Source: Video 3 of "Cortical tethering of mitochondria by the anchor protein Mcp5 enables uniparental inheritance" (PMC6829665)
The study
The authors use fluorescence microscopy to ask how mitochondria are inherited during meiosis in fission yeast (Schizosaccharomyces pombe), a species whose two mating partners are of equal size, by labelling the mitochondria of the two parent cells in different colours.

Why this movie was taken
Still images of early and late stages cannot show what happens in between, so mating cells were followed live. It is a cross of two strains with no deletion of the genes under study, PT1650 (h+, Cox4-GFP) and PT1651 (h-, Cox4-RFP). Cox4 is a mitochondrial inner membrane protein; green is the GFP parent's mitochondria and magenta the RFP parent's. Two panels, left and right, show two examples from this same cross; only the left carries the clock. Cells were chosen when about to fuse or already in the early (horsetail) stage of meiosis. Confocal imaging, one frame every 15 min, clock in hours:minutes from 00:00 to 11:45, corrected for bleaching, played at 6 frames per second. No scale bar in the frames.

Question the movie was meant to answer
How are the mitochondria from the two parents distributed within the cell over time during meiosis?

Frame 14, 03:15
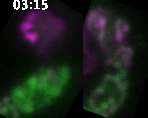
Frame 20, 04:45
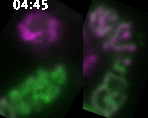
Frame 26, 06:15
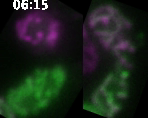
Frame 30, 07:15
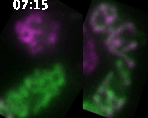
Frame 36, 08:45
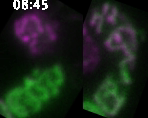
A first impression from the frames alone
The least mixed GFP mitochondria sit at the parental boundary, not at the far end. In the frames, the junction segment is visibly more GFP-dominant than the rest of the GFP half. This is clear from about 03:00 and strong at 05:15-06:30, 08:15-09:30, 10:00-10:15 and 11:45, while tubules deeper in that half carry both tags. Mixing by fusion or diffusion of protein from the partner predicts the opposite: most RFP near the boundary and least at the far end. Inference: the boundary segment may be a fusion-incompetent or tethered fragment isolated from the network, a site where new Cox4-GFP is made and imported locally, or a piece that lost or never received RFP. Its GFP seems to brighten over time, which favours local addition over simple exclusion. The notes say the piece keeps its dominant tag but do not address this inverted gradient.

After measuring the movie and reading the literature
One zygote's junction mitochondria gain less partner tag
In 1 of 1 partly mixed fission yeast zygote filmed here, the green parent's mitochondria nearest the partner end up with less of the partner's red tag than those further away, but none of three other examples clearly shows this and the cause is untested.

The tests that would settle the cause (z-stacks, photobleaching, tag swap, many zygotes) cannot be done on these files. The mechanism test that could be done, detachment, came out against my preferred reading. What follows concerns one cell.

When two fission yeast cells mate, their mitochondria mostly stay on their own sides. In the right-hand zygote of Video 3 they partly mix. Entry across the junction should make the nearest green tubules the reddest. The first reader saw the reverse.

It is there in that zygote. At the start the ordinary order holds (log2 difference -0.18 to -0.45, frames 1-4). It is lost by about frame 8, and from frame 21 junction tubules are the more green-dominant in 28 of 28 frames, or 27 of 28 with a fixed background, mean 0.39 or about 1.3-fold. The size varies from 0.19 to 0.93 with background, but the sign holds, as it does across twelve region borders. Channel shifts do not remove it, nor does matching for GFP (except at low GFP) or for tubule contrast.

The late difference goes mainly with red. RFP at the junction rises early, then plateaus at 38-45, while the rest climbs to 58. So the piece did receive RFP. From frame 21 junction GFP does not climb above that of the rest, which argues against local GFP addition. But junction GFP did catch up over frames 1-8, and it rose in the left pair too, so this idea is weakened, not excluded.

I infer that junction tubules exchange less with their own network (about 35%). Against this, the excess is smaller in frames where the piece is detached (0.33, n = 15) than attached (0.47, n = 13). Chance in one cell is nearly as likely. Projection remains possible: tolerating misplaced red lowers the excess from 0.49 to 0.14-0.29, and low-GFP pixels show no red deficit.

It does not generalise here. None of three testable other examples shows it clearly: the Video 2 ascus is flat, the left pair is opposite early and only slightly inverted late, and the mcp5-deleted zygote is most mixed at the junction. The RFP half of the same zygote shows the ordinary direction. Averaged profiles in Fig. 2B (n = 18) and Fig. 5D (n = 33) do not show it.

The paper plots this cell in Fig. 2C and calls it partially mixed; its Discussion is silent on a gradient. What is new is only the order of mixing in one half of one zygote, cause untested.

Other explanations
1. Chance in one cell, about 25%: few tubules lie in the neck. For: 0 of 3 other examples repeat it clearly. Against: steady for 28 frames, but those are not independent cells.
2. Projection, haze or thickness, about 20%. For: maximum projections; excess shrinks with RFP maximum filtering (though this also borrows red from the RFP half); magnitude depends on background; no RFP deficit at low GFP. Against: survives contrast-matched and GFP-matched comparison, local background subtraction and channel shifts; reversed early in the same cell.
3. Spore-specific or leftover cytoplasm, about 10%: tag alleles segregate at sporulation. No spore marker here; untested.
4. Local addition of GFP (the reader's favoured idea), about 10%. Against: from frame 21 the excess goes with low RFP, and boundary/rest GFP does not climb above about 1. For: that GFP ratio did rise from 0.5-0.6 to about 0.9 over frames 1-8, and in the left pair junction GFP rose 48 to 94 while far GFP fell 141 to 122; movement of tubules would do the same. Not excluded.
Channel misregistration: rejected up to 1.5 px.

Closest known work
Nearest: PMC6829665 (opened; the source). Same cell, plotted as 'partially mixed'. Left as new: only the order of mixing within the GFP half of this one zygote.
PMC8129777 (opened, passages): some spores of S. pombe natural-isolate crosses carry mixed or recombined mitochondrial genomes, so parental mitochondria can fuse; no imaging, no spatial order.
Others were seen only as search abstracts, none reporting this; the searches covered titles and abstracts only.

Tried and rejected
Detachment as the cause: excess smaller, not larger, in detached frames at all three thresholds. Misregistration up to 1.5 px. Saturation, sampled frames. Crowding: contrast-matched pixels still differ, so crowding alone is unlikely but not excluded without z-stacks. Symmetry: in the RFP half the near-junction part is slightly more mixed than the far part in every window from frame 13 (-0.33 v -0.50 in frames 37-48), the ordinary direction. Left-pair regions are coarse with low red.

